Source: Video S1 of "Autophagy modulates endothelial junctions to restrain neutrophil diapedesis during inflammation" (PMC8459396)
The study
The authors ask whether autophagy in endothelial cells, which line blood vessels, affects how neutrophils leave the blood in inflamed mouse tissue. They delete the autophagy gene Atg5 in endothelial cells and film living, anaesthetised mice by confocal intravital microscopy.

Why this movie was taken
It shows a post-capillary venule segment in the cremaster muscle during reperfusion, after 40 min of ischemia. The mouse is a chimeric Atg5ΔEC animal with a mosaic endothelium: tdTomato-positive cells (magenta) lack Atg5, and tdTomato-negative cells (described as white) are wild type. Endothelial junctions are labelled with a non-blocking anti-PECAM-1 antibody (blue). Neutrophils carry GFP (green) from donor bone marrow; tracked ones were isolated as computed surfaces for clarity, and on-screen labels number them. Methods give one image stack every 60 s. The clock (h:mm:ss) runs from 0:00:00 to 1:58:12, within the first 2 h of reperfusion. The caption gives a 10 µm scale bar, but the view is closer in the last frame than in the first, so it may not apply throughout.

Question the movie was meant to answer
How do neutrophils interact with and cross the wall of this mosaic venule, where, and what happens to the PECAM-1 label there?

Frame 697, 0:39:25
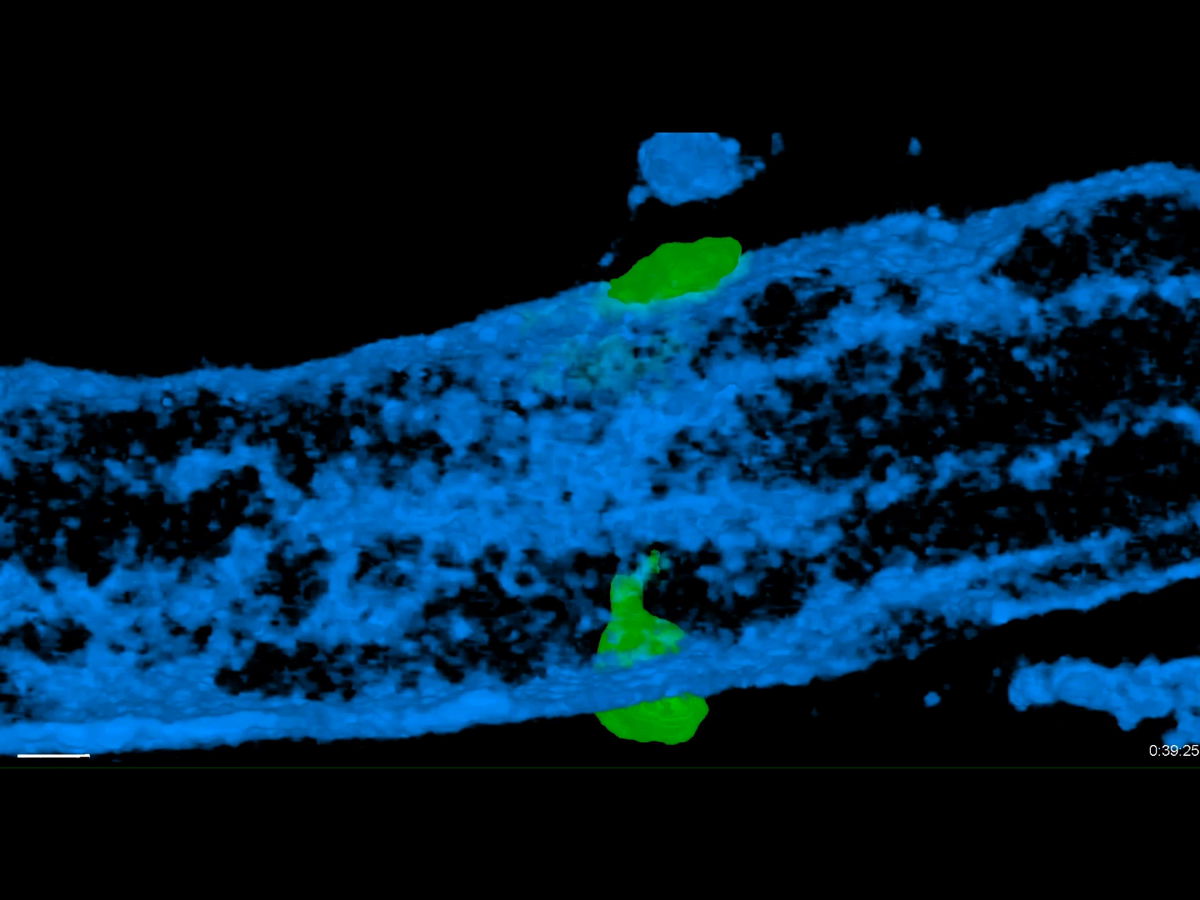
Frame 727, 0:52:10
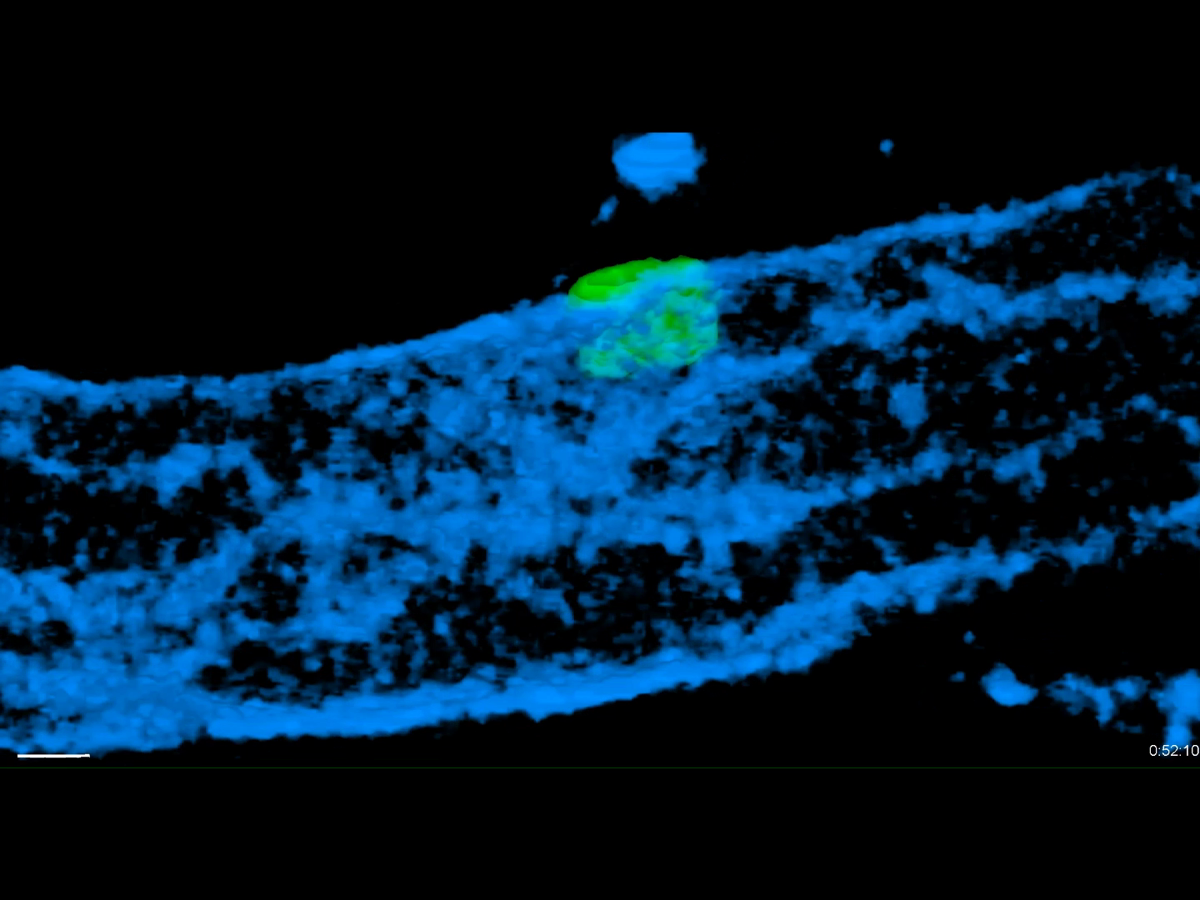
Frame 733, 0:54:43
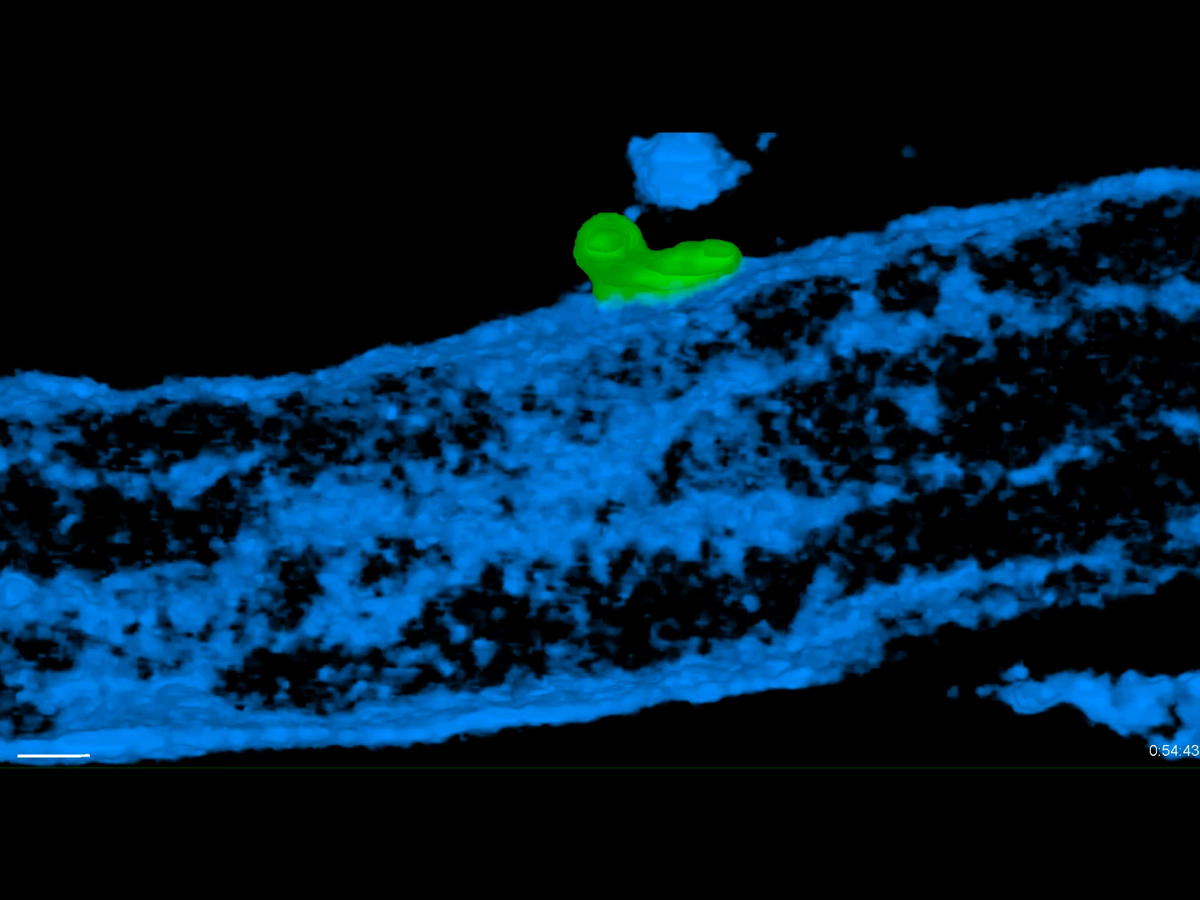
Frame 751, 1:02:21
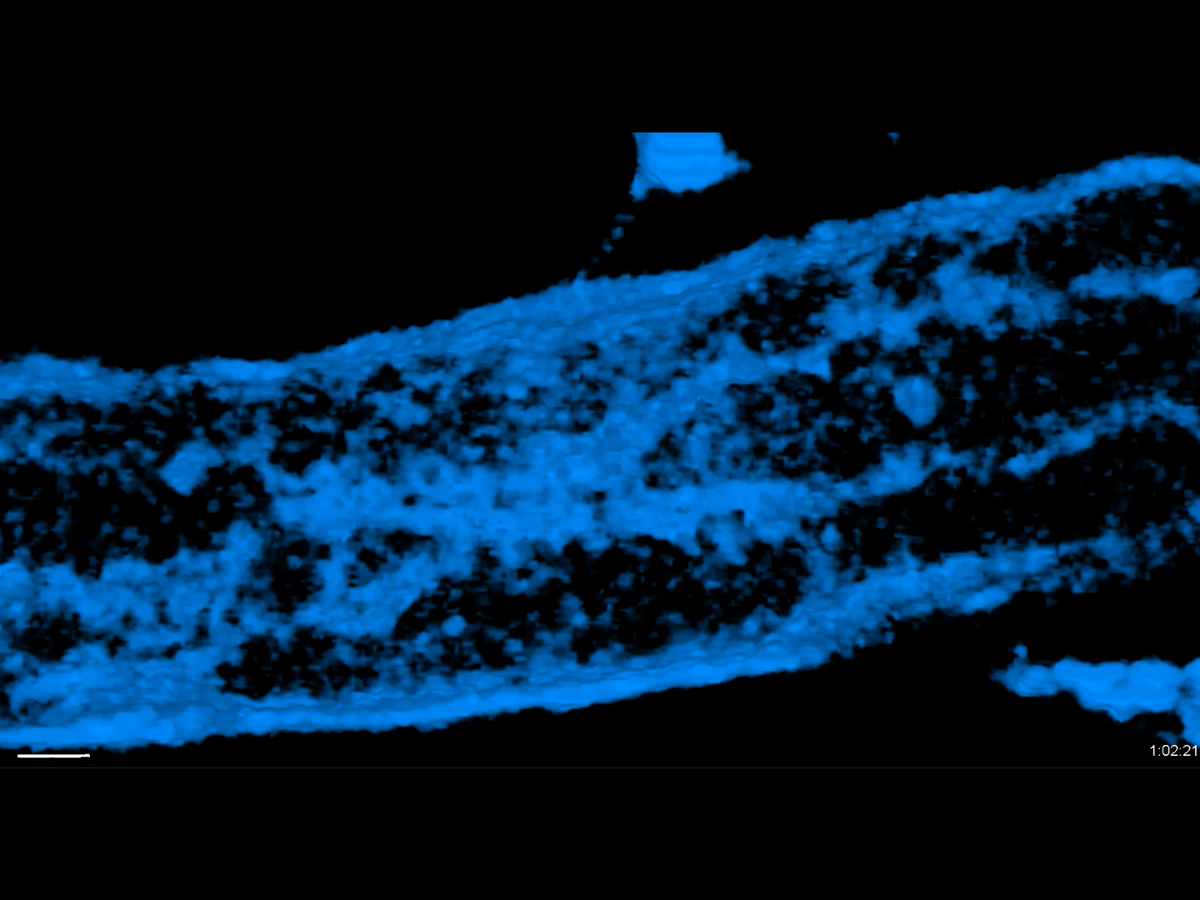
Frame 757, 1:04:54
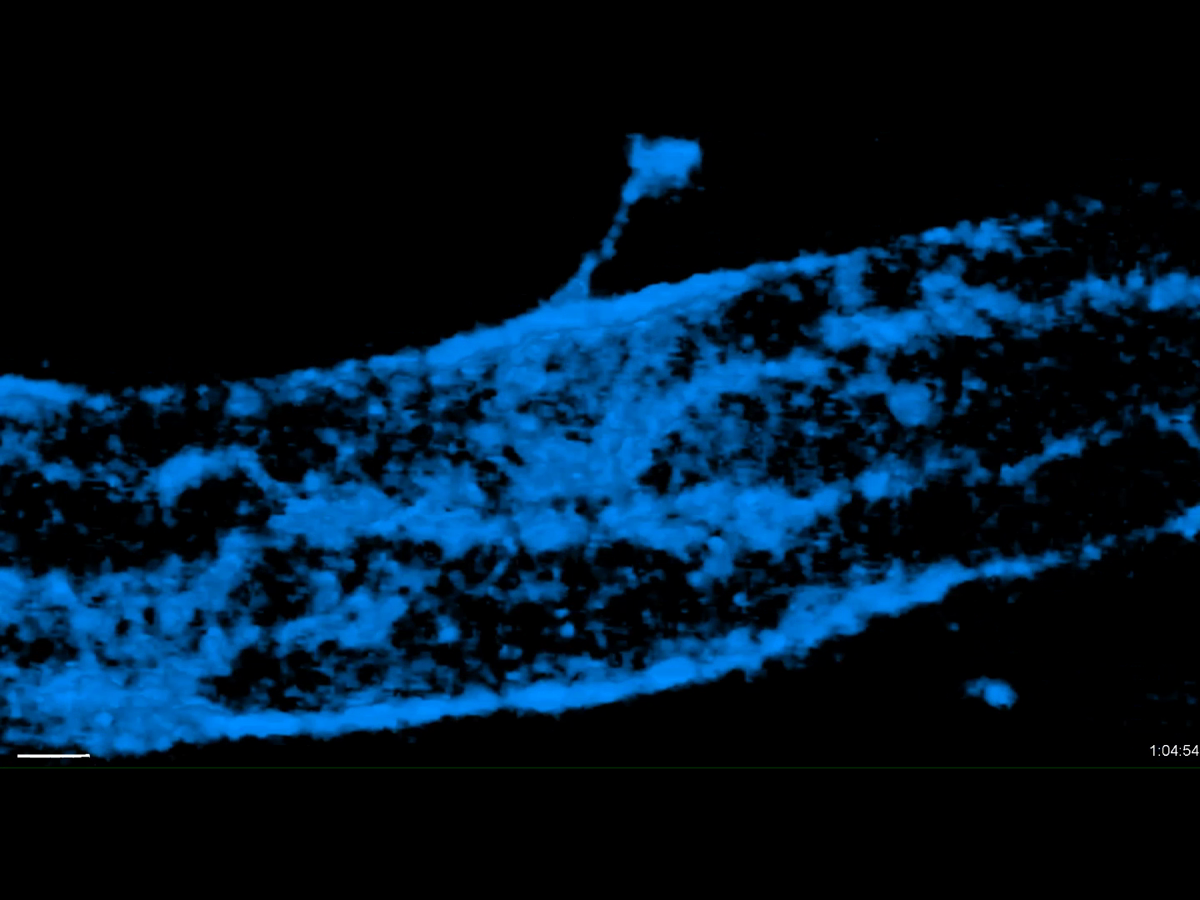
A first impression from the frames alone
Neutrophils appear to share a circumferential lane beneath the endothelium. Frames: after crossing, the cells move mainly around the vessel, with little displacement along it. One of the first pair reaches the wild-type-side flank at 39:25. Neutrophil 3 crosses at a different gap, yet its GFP spreads under the former pore 1 region by 1:24:49, and it finally leaves through the same flank at a similar position along the vessel (1:51:55). Neutrophil 4's forward piece heads the same way at 1:58:12. Established: neutrophils crawl along pericyte processes in other venules. Inference: an external structure or guidance cue may set the path and also help place the hotspot above it.

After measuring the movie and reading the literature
Neutrophils crawl around a venule beneath its lining
After crossing one leaky stretch of a small vein's lining, three followed neutrophils crawled along its outer face and two of the three left on the same side, which chance alone can explain, so a shared lane is not shown.

Neutrophils leaving blood first cross the endothelium, then crawl in the thin space between it and the pericyte sheath. The first reader proposed that cells here share a narrow lane around the vessel, set by an outside structure.

The tests that would settle this, pericyte or matrix labels and three-dimensional tracks, cannot be run on this movie. The test that could be run came out against the claim. Two of three followed cells leave by the lower, wild-type-side flank and one leaves by the opposite flank (frames 689-741). With two visible flanks, two of three must agree. Their exits lie up to 104 px apart at first exit, after drift correction. Random walks with neutrophil 3's own steps and starting point, when they reach that flank, land as near in 27-41% of runs, and within 50 px in 13-20%. A later exit of neutrophil 3 is closer, about 20 px, but selecting it is post hoc.

The strip is not narrow: lower-flank pieces span about 300 px, several cell widths, and neutrophil 3 first travels about 180 px along the vessel. A bias towards moving around the vessel appears in all three cells when projected motion is converted to arc length. Without that conversion it is lost in two of three and is not significant in every version for neutrophil 3.

What is seen is still real. In three of three followed cells, green passes behind the PECAM-1 wall and reaches the vessel's edge. Neutrophil 3 crosses at a separate gap, spreads below the former pore 1 region, reaches the lower flank, turns back under the wild-type cell and goes out again; intermediate frames show one continuous cell. Neutrophil 4 is filmed only at the start of its path. Only selected cells were rendered, and green is cut off just below the vessel.

The best account is ordinary sub-endothelial crawling. A guiding pericyte process is plausible but untested, and nothing supports the idea that it also places the endothelial hotspot. Video S2 cannot test it because its cells are not followed after crossing.

The source paper's caption already reports abluminal crawling; no figure or supplement viewed plots a route. The nearest paper opened, Joulia and colleagues, shows directed crawling along pericyte processes to shared exits near mast cells in this muscle; another describes entry and exit hotspots with back-and-forth crawling. What remains is an unlabelled example of known behaviour in a mosaic Atg5 venule.

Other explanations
1. A real shared exit region or pericyte path used by N2 and N3 (about 15%). For: N3 started far away, passed under pore 1, and revisited the same sector. Against: the chance test is not passed; only one independent starting point.
2. Leader-follower trail rather than anatomy (about 5%): N3 reaches the flank about 50 min after N2; not distinguishable here.
3. An outer structure that also positions the endothelial hotspot (under 5%): no evidence; divergent exits argue mildly against, and Joulia et al. report only about 30% of endothelial crossing near mast cells.
Contributory, not exclusive: selection and display. Only chosen neutrophils are rendered as surfaces and green is never drawn below y about 767; depth below the vessel may look like motion around it. N1 and N2 merge in frames 679-687, so which one went up is uncertain; that one went each way is not.

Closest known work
Nearest: PMC9672103 (Joulia 2022; opened in parts). Same tissue; directed abluminal movement along pericyte processes to exit hotspots near mast cells, commonly more than 3 consecutive cells. Differs: TNF, pericytes and mast cells labelled, wild-type endothelium. It already tests the proposed idea; what is left here is only an unlabelled example in a mosaic Atg5 venule after ischaemia-reperfusion.
PMC6456621 (2019; opened in parts): preferred entry and exit sites, perivascular crawling over 20 min, back-and-forth motion. Differs: two-photon, fMLP; no circumferential lane in the parts read.
PMC6303217 (Girbl 2018; opened in parts): sub-EC crawling on pericytes depends on CXCL1; exit by pericyte gaps.
PMC3448630 (2012; opened in parts): pericyte gaps and low-expression matrix regions enlarge for passage.
PMC3371725 (Proebstl 2012): not openable, known only as cited in checks.
PMC8167051, PMC8437435: abstracts only.

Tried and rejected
One narrow lane for all cells: rejected (1 of 3 leaves opposite; pieces span about 300 px). Purely circumferential motion: rejected for N3's first leg. Exit coincidence as evidence: rejected by the random-walk null. Arc-corrected anisotropy as proof: not relied on, since 2 of 3 cells lose it without the correction. Drift as cause of overlap: drift 12-46 px, overlap survives. Unrelated GFP pieces at N3's turn-back: rejected. Replication in Video S2: not testable. Scale bar measurement failed twice, so no micrometre values are given.

